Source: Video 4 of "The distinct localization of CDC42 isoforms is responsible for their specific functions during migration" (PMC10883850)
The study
The small G protein CDC42 exists in vertebrates as two splice isoforms, ubiquitous (CDC42u) and brain (CDC42b), which differ only in their carboxy-terminal sequence. The authors compare the two in primary rat astrocytes and neural precursor cells, using isoform-specific knockdown, tagged proteins, and migration and dextran-uptake assays.

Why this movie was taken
To look at CDC42b together with N-WASP, a CDC42 effector, in a living cell. It shows an astrocyte migrating 5 h after a scratch wound in the monolayer, expressing both tagged proteins; plasmids were microinjected into wound-border cells. Left panel: mCherry-CDC42b (labelled Cherry-BrCdc42), greyscale. Middle: GFP-N-WASP, greyscale. Right: merge, CDC42b red and N-WASP green. Spinning disk confocal, one image every 10 s. The printed clock (min:s) runs from 00:00 to 08:40, although the caption gives a total of 20 min. Scale bar 10 µm.

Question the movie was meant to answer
Where in the migrating cell are CDC42b and N-WASP found over time, and how do their distributions compare?

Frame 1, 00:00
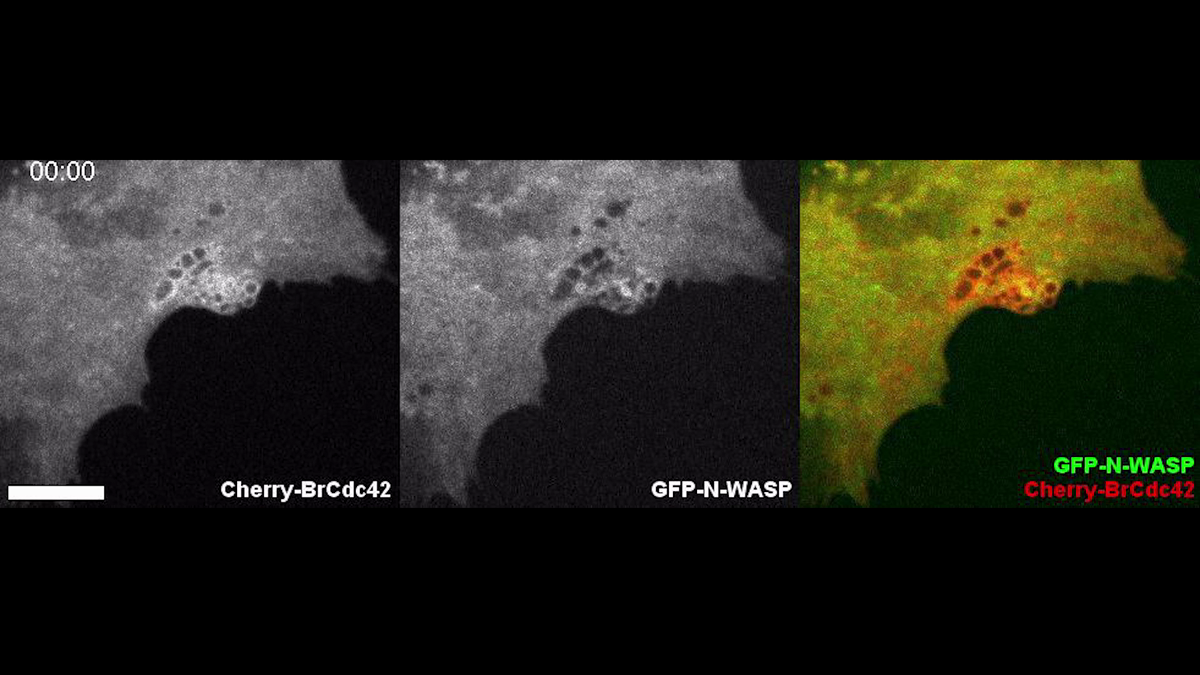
This astrocyte borders a scratch wound and is probably taking up fluid just behind its free edge, while both tagged proteins also fill its cytoplasm. CDC42 is a molecular switch: in its GTP-bound form it binds N-WASP and relieves its autoinhibition, so that N-WASP can drive Arp2/3 to build branched actin, which can push out a protrusion or shape and propel a vesicle. The two isoforms share the domain that binds effectors, but their different tails carry different lipid modifications, which could send the same switch to different membranes. The movie asks which membranes CDC42b occupies and whether N-WASP joins it there.

At this moment CDC42b is concentrated in one patch by the wound-facing margin, around and between round compartments about 1–2 µm wide whose lumens exclude both proteins. Their size and position suggest macropinosomes, though without a fluid tracer other large endosomes remain possible. N-WASP is more diffuse. Its brightest focus lies within the most CDC42b-rich membrane, about 2 µm behind the edge, and a small N-WASP ring marks one compartment deeper in the patch. The compartments right at the edge have CDC42b rims but little N-WASP, as do most of the deeper ones. N-WASP may therefore mark only a subset of CDC42b membranes, but a single frame cannot show whether that subset is defined by age. Neither protein forms a continuous band along the rest of the leading edge.

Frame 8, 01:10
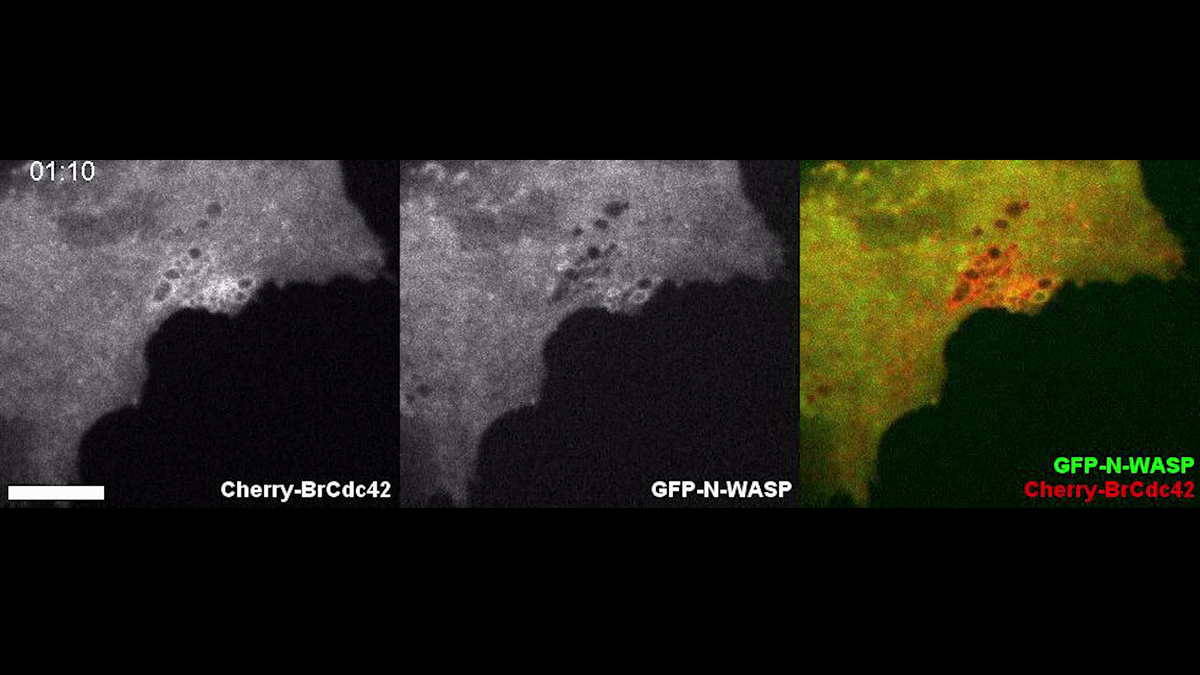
N-WASP is being recruited to one compartment after another in short bursts, while CDC42b stays on the cluster throughout. The N-WASP focus present at the start fades within about 20 s. By 00:20 a new focus forms at the very edge, opens into a small ring by 00:40, and has largely gone by 01:10. By then a second, elongated N-WASP ring stands out nearly 3 µm away along the margin, on a different compartment. CDC42b already outlined that compartment at 00:00, although its lumen is faint around 00:40–00:50, so CDC42b was there about a minute before N-WASP. N-WASP therefore does not simply mark brand-new membrane; it more likely marks a brief later step, probably with local Arp2/3 actin assembly, which is not imaged. CDC42b's presence alone is evidently not enough to hold N-WASP; its activation state or other cofactors may set the timing.

Among the deeper compartments, one large lumen disappears by 00:20 and leaves much smaller lumens, and N-WASP strengthens at that spot until about 00:50. The compartment may have shrunk, broken up or left focus, and actin assembly could be helping to reshape its membrane. The compartments farthest inside barely move and stay without clear rims, and the wound edge hardly advances.

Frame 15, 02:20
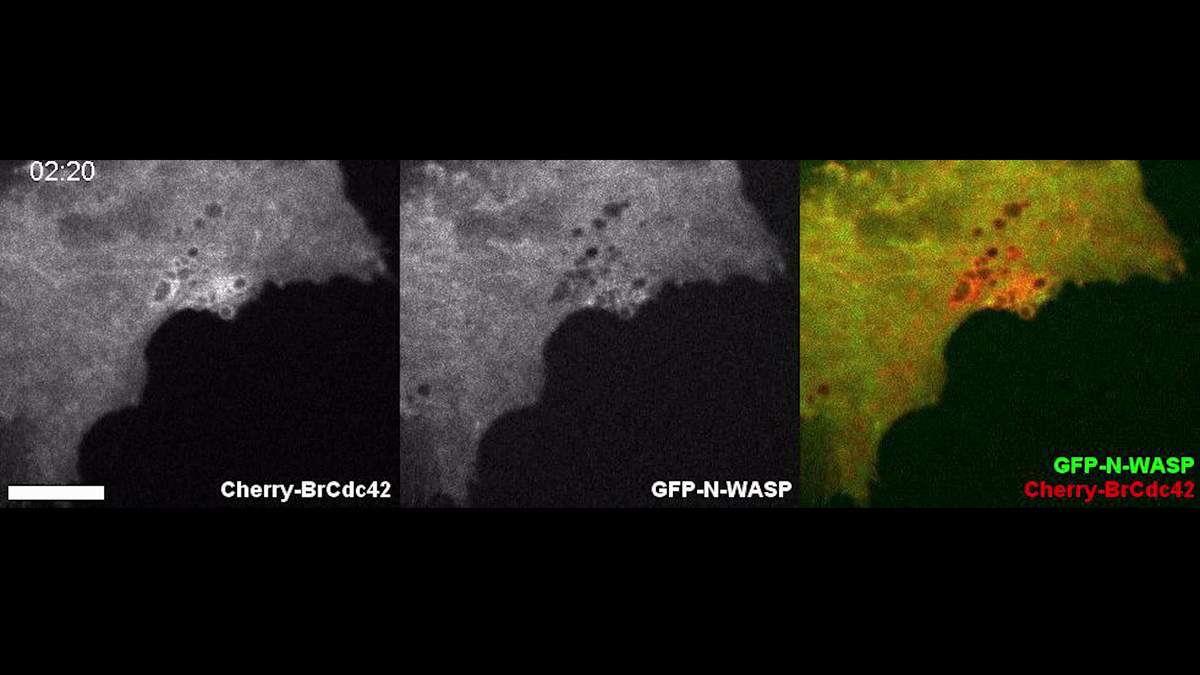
The N-WASP-coated compartment loses its lumen and then its coat, while a new CDC42b-ringed structure forms at the free edge. The N-WASP ring seen at 01:10 brightens until about 01:50–02:00 as its lumen fills in for both proteins, then fades sharply by 02:20, although CDC42b there hardly changes. The coat lasted about 70 s. Actin could be squeezing or collapsing the compartment: in fly salivary glands, actin built through WASp and Arp2/3 expels the contents of fused secretory vesicles (PMC4686765). Drift out of focus could also close the lumen in the image, and neither actin nor fluid is shown.

From about 01:30, a small ring bulges roughly half a micrometre past the margin, clear in CDC42b by 01:50, while N-WASP around it is still faint at 02:20. It could be a forming macropinocytic cup seen end-on, or a vesicle pressed against the edge; its closure is not resolved. CDC42b is again there before strong N-WASP. The delay is not universal: at another spot on the margin, CDC42b increases further while N-WASP doubles between 01:30 and 01:50, almost together. The deeper compartments keep CDC42b around them with little N-WASP, and the wound edge otherwise hardly advances.

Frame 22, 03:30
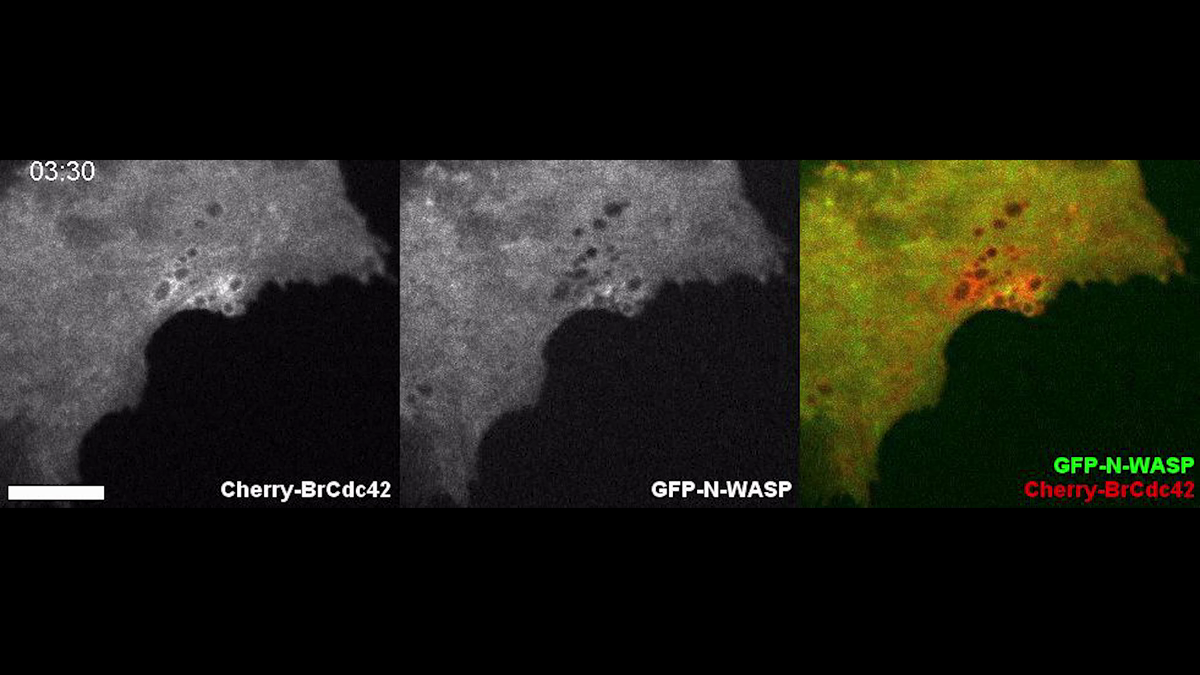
N-WASP becomes visible on the ring at the free edge, later than CDC42b. CDC42b outlined this ring by 01:50, but N-WASP forms a distinct rim only by about 03:00 and keeps it at 03:30. Over the same interval the bulge draws back by about half a micrometre until it lies flush with the margin. Both signals rise, but N-WASP rises faster, so its level relative to CDC42b roughly doubles. A lag of about a minute would fit CDC42b marking the membrane first, with N-WASP accumulating once the switch is activated or a cofactor such as PI(4,5)P2 or an adaptor is in place; none of these is visible. N-WASP recruitment here is still weak: its rim is no brighter than the cell's cytoplasm, so part of it may be cytoplasm drawn around the ring. Whether the ring is an open cup or a sealed vesicle remains unresolved.

A compact N-WASP focus appears just behind the edge by 02:50, peaks around 03:00–03:20 and is weaker by 03:30, within CDC42b-rich membrane. It could be a brief actin-nucleating patch on a small vesicle. The large deeper compartment keeps CDC42b without an N-WASP rim, so N-WASP recruitment remains local and selective.

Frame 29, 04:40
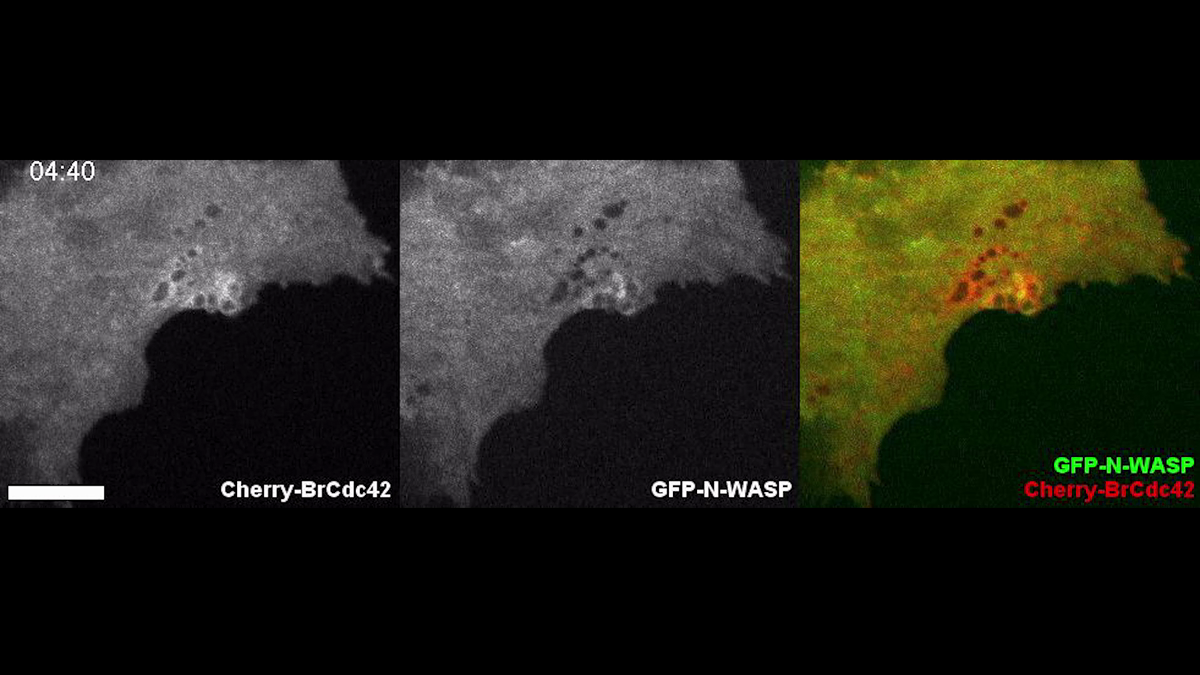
N-WASP recruitment now spreads inward, building on CDC42b-rich membrane a few micrometres behind the free edge. From about 04:00 an N-WASP patch strengthens there, and by 04:40 it forms bright, irregular strands between the compartments that overlap CDC42b. CDC42b was already high in this region, so the new patch again fits CDC42b occupying the membrane first and a further trigger bringing in N-WASP. Local Arp2/3 actin assembly could be pushing or reshaping several small vesicles, but the patch is too crowded to assign to one of them.

The ring at the edge still carries both proteins at 04:40, so its N-WASP has lasted about 100 s. It remains at the margin, with no internalisation resolved. The large deeper compartment keeps CDC42b without a clear N-WASP rim. A faint N-WASP streak farther inside the cell, clearest around 04:30, lacks matching CDC42b enrichment, so some N-WASP may be recruited by other means. The wound edge barely advances.

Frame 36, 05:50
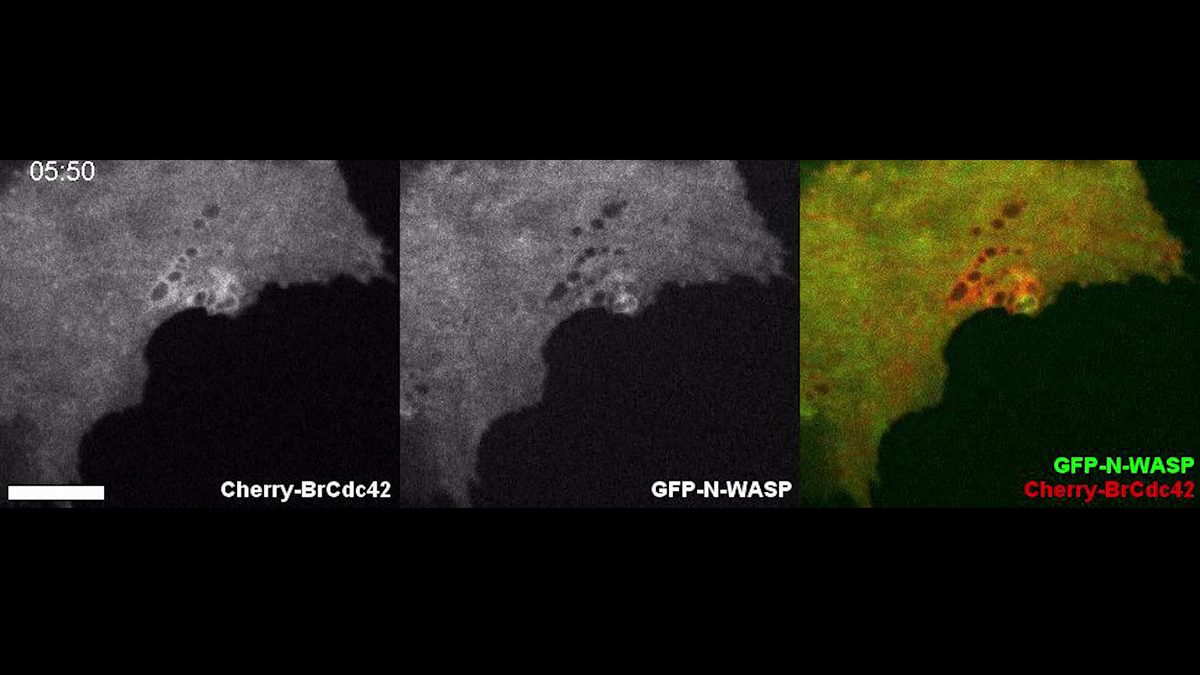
N-WASP now builds up strongly on the compartment at the free edge, which has been followed without a break since it bulged out, while that compartment stretches along the margin. Its lumen roughly doubles in length, from about 1 to 2 µm, between 05:10 and 05:40, by extending or by joining an unresolved neighbour; the nearest resolved neighbour stays separate. The N-WASP rim is distinct by 05:00 and strengthens to about 1.4 times the cytoplasm by 05:50, while CDC42b on the same rim stays nearly constant. Strong N-WASP recruitment thus comes about four minutes after CDC42b first outlined this compartment, so a further trigger, such as CDC42 activation, a phosphoinositide or the change of shape itself, probably controls it. N-WASP is also uneven around the one compartment: the older, rounder half is coated, whereas the new extension has CDC42b but still little N-WASP.

The part of the deeper N-WASP strands nearest the edge thins out, but a compact focus about 4 µm inside persists on CDC42b-rich membrane. The N-WASP streak farther inside shrinks and weakens without CDC42b joining it. The large deeper compartment still lacks a continuous N-WASP rim, internalisation of the marginal compartment is unresolved, and the wound edge barely advances.

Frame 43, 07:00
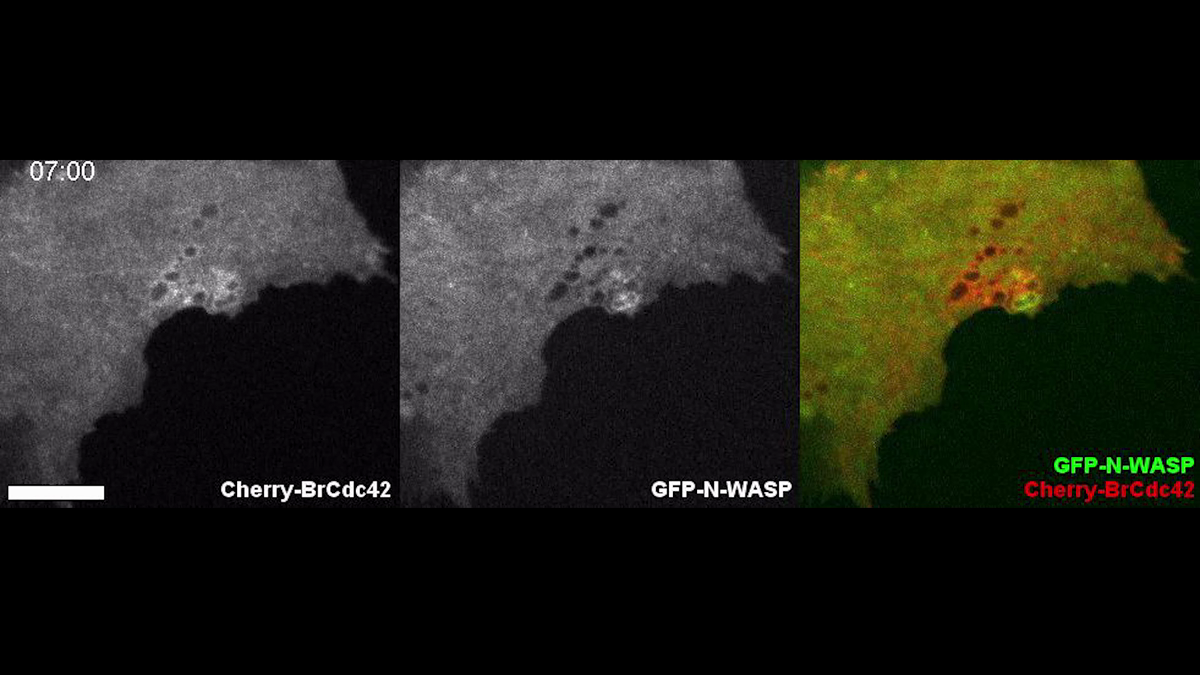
The compartment at the free edge becomes fully coated with N-WASP and then pinches at its waist. N-WASP spreads onto the uncoated extension by 06:00, so the whole outline is now covered while CDC42b on it stays roughly level. From about 06:10 N-WASP also crosses the middle of the compartment as a bridge at 1.3–1.5 times the cytoplasm, and by 06:20–07:00 the single elongated lumen appears as two small lobes. CDC42b is weak in this waist at first and reaches about cytoplasmic level by 07:00. N-WASP is thus concentrated where the membrane narrows, as expected if local Arp2/3 actin assembly, perhaps helped by curvature-sensing adaptors, were constricting it. Two vesicles pressed together, or membrane folding over the lumen, could look similar, and actin is not imaged.

Just behind it, a neighbouring compartment becomes clearly outlined by CDC42b again from about 06:00 yet carries little N-WASP. Two membranes a micron or two apart therefore differ in N-WASP, which again suggests that a local cue beyond CDC42b's presence selects where it accumulates. The compact N-WASP focus deeper in the cluster has stayed enriched since about 04:00, so recruitment there is sustained. The large deeper compartment keeps CDC42b without a clear N-WASP rim, and the wound edge barely advances.

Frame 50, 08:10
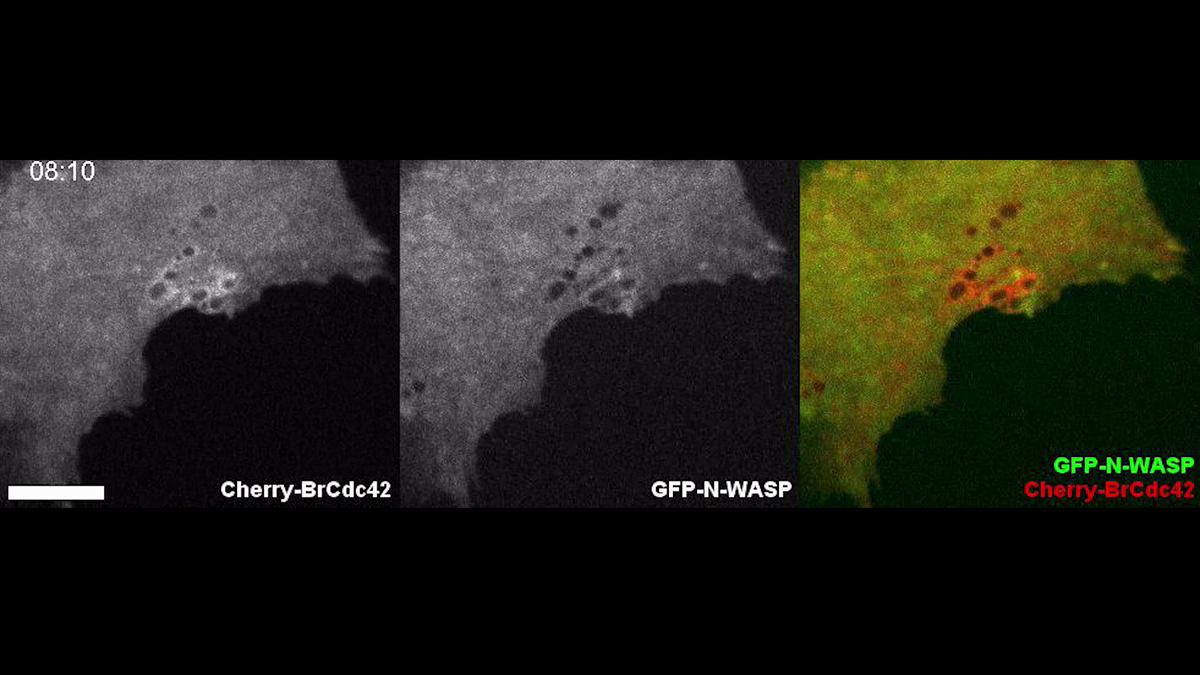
The two lobes of the compartment at the free edge now part ways, and N-WASP leaves one before the other. The lobe away from the closing point loses its N-WASP rim between 07:10 and 07:40, falling below the cytoplasm, while its lumen grows from about 0.4 to 1 µm² between 07:30 and 08:00 and keeps a modest CDC42b outline. The other lobe stays strongly coated until 07:30, then its lumen vanishes by 07:50, leaving N-WASP beside a small point of the margin that has faded further by 08:10. A formerly coated membrane has therefore shed N-WASP while still carrying CDC42b. The coated lobe may have been squeezed until its contents passed into the other, or it may have emptied outside, pinched off or left focus; fluid and actin would be needed to tell.

Strong coating lasted about two minutes, so even sustained recruitment is reversible. Loss of N-WASP probably ends local Arp2/3 activation, through lipid turnover or CDC42b inactivation, neither of which is visible. Deeper in the cluster, N-WASP persists as a compact focus on CDC42b-rich membrane, so its loss is local. The wound edge still barely advances.

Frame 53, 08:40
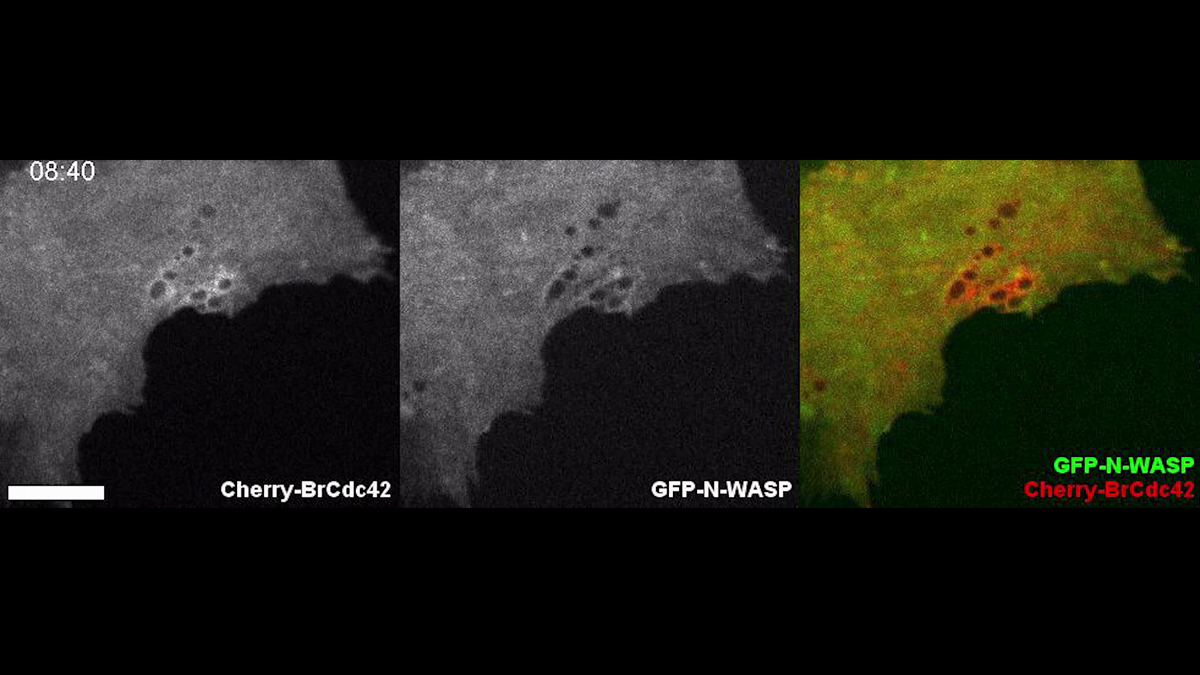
The margin is settling into a state with CDC42b but little N-WASP, while one deeper site keeps its N-WASP. The last N-WASP at the margin keeps fading from 08:10 to 08:40 and no new ring forms. The deeper N-WASP focus dips slightly at 08:30 but is still well above the cytoplasm at 08:40, so it has lasted more than four and a half minutes on CDC42b-rich membrane. CDC42b still outlines the compartments. The lobe that shed N-WASP stays compact behind the margin, and the CDC42b-ringed compartment behind it looks larger, through filling or a shift in focus. That compartment has been traceable since 00:00 and has moved from about 1 to 3 µm behind the edge, keeping CDC42b and little N-WASP.

Over the whole movie, CDC42b occupies this group of probable macropinosomes persistently, while N-WASP joins subsets of them for tens of seconds to several minutes. Twice, near the edge, an N-WASP-coated lumen narrowed and disappeared. This fits N-WASP driving local actin assembly that squeezes or reshapes membrane already carrying CDC42b, with another signal setting the timing. Co-localisation alone does not show that CDC42b recruits or activates N-WASP, and neither fluid entry nor cup closure was resolved.

